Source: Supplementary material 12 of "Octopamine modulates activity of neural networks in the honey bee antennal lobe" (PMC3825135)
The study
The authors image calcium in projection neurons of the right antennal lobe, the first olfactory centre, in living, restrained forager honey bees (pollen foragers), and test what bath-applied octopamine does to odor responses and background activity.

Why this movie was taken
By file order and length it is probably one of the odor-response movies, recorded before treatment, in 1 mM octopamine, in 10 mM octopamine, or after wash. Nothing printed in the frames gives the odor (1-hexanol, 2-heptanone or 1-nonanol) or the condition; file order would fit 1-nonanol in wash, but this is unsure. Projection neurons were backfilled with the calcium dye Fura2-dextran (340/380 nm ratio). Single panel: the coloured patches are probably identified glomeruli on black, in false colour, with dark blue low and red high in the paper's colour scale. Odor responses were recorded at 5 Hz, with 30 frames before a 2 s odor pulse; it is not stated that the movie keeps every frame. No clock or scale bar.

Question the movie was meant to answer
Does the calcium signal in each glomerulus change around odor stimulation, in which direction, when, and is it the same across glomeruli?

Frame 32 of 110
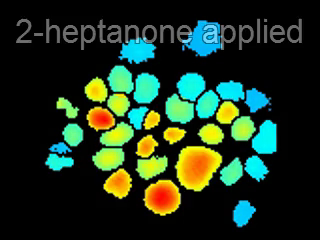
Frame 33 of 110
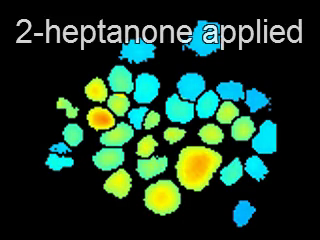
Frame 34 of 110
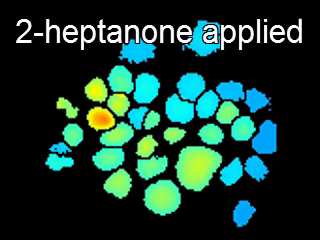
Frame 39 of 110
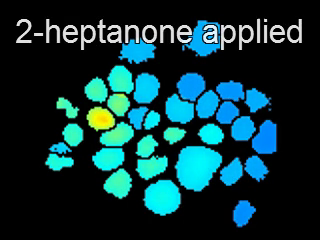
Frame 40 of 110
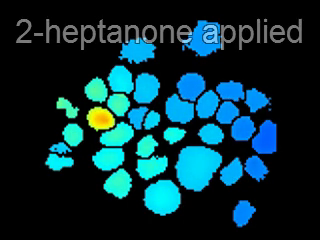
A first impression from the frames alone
Response duration follows lobe region more than response strength. The frames show the outer rosette, largest and round marginal glomeruli all responding strongly at frame 32. By frames 38-42 the rosette side is still clearly raised, while the largest and round marginal ones have lost most of their rise and the flank is near baseline. Peak size does not predict persistence: the round marginal glomerulus starts among the highest and decays early, while modest rosette responders keep a larger share. Inference: receptor types with different adaptation, or patchy inhibition from local interneurons, could make one part of the lobe report odor presence while the rest reports onset. Phasic and sustained projection neuron responses are already known; the regional grouping is the less expected part. Shared scattered light from the leading glomerulus could enlarge the apparent region.

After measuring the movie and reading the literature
Bee odor-response duration differs between glomeruli and odors
In one bee smelling 2-heptanone, glomeruli on one side of the imaged smell centre stayed active through much of the odor pulse while equally strong ones on the other side faded within a second; this order was weaker in repeats, and responses lasted longer in nearly all glomeruli with two other odors.

Three tests this claim needs could not be run: other bees, blocked inhibition or receptor-neuron imaging, and imaging that limits scatter. The mechanism is therefore untested, and the repeats came out weaker than the main movie.

A honey bee's antennal lobe sorts odors into glomeruli, each fed by one receptor type. The first reader saw that glomeruli answering 2-heptanone equally strongly did not stay active equally long, and that long responses clustered.

The pixels bear this out for the main movie. The outer rosette glomerulus and the round marginal one start almost level (0.55 and 0.53), yet late in the pulse the first keeps 69% of its rise and the second 14%. Across 23 responding glomeruli, the share kept is unrelated to peak size (rho -0.09) but follows position across the image (rho -0.87), with or without the leading glomerulus. Other thresholds and windows, or drift correction, leave this intact.

The five other movies opened come from the same bee. The left side keeps more in 5 of 5, but position reaches p<0.05 in 3, and in only 1 without the leading glomerulus. Two left neighbours show no late signal before treatment. The order of glomeruli repeats better: 2-heptanone before treatment and after wash agree at rho 0.78.

Odor matters broadly. Between 2-heptanone and 1-nonanol after wash, the share rises in 16 of 16 shared glomeruli; the round marginal one goes from 0.14 to 0.65. With hexanol it rises in 20 of 23. So the image does not divide into one region that always reports odor presence and another that reports onset. But the rank order is partly kept (rho 0.62 with nonanol), so a weak positional bias remains possible. Changes special to single glomeruli mostly lie within the scatter of same-odor repeats, and I do not claim them.

Scattered light is a partial rival. Late signal falls with distance from the leading glomerulus, which cannot be separated from position. In this movie neighbours copy little of its jitter, and one glomerulus 37 pixels away is almost dark late on while two further off are not. In the hexanol movie, and for one neighbour in two octopamine movies, the jitter test does not exclude scatter.

The paper already says decay differs between glomeruli, and its 2-heptanone figure legend notes longer responses in some. Later work sorts bee projection neuron responses into phasic, tonic and long classes. I found no map of persistence in what I read. What remains is a well-measured instance of known diversity, with a suggestive spatial order in one trial of one animal.

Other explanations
1. Fixed positional property (one side of the lobe slow, the other fast), 20%. For: steep gradient in the main movie; left mean higher in 6 of 6; the 16 glomeruli shared with nonanol keep much of their order (rho 0.62), left 0.42 to 0.63 and right 0.16 to 0.47 (averaged by hand). Against: rho x -0.20 in 1 mM and -0.41 in 10 mM; left-right difference only 0.53/0.45 for hexanol; right-side glomeruli keep about half their rise to nonanol, so it is not a presence/onset division.
2. Scattered light from #13 as main cause, 12%; probably a contributor. For: late signal falls with distance from #13 (rho -0.75); position and distance cannot be separated (partials -0.36 and -0.32); in the hexanol movie, and for #9 in the 10 mM and 1 mM movies, jitter slopes match or exceed late-signal ratios, so the test does not exclude scatter there. Against: in the main movie neighbours copy little of #13's jitter (slopes 0.03-0.20, late ratios 0.30-0.43), over only 15 frame steps. #14 at 37 px carries 5% of #13's late signal, while #19 (31 px) and #11 (34 px) carry 30% and 40%, and #22 (53 px) and #21 (75 px) 33% and 32%.
3. Drift, bleaching or display scaling, 3%. Drift correction changes nothing; share is unaffected by a linear per-movie scale, though linearity is assumed.
4. Response strength, 5%. Within the main movie rho -0.09. Between odors it is not excluded, as movies appear separately scaled; the paper plots A33 as far stronger to nonanol than to 2-heptanone, and #31 is probably A33 (inference).

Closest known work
Nearest: PMC3825135 (source, opened). Same recordings; reports that response duration differs among glomeruli, including to 2-heptanone. Left as new: duration plotted against position, and its independence of peak size, in one bee.
PMC11377060 (eLife 2024, passages opened): 546 bee projection neuron responses sorted into tonic, long, and short phasic (about 15%) groups. Same: phasic and sustained classes side by side. Differs: other odors, 5 s pulses; no spatial map of classes in the passages read.
PMC3824823 (passages opened): lateral-tract neurons fast and broad, medial-tract slower and odor-specific, from two hemilobes. Same: anatomical grouping of dynamics. Differs: speed and specificity, not persistence.
Girardin et al. 2013 on spatially patchy inhibition: seen only as a reference title, not found by search, not read.

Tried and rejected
Peak size as predictor: no relation in the main movie. Drift: corrected, no change. Single-glomerulus leverage: dropping #13 keeps the main result but leaves 1 of 5 repeats below p=0.05. With a stricter threshold the repeats are: pre rho -0.62 (p=0.054, n=10), 1 mM -0.36 (p=0.43, n=7), 10 mM -0.57 (p=0.027, n=15), hexanol -0.40 (p=0.036, n=28), nonanol -0.48 (p=0.13, n=11). Decay after odor offset: no position relation in the main movie (rho 0.16). My own first reading, that persistence belongs to particular glomerulus-odor pairs, was dropped: the odor effect is mostly a shared shift and the remainder lies within repeat scatter. The supplied guess of 1-nonanol is wrong: frames print 2-heptanone. M16 prints 2-hexanol while the paper names 1-hexanol. Folders for movies I had not opened were on disk; I did not analyse them.

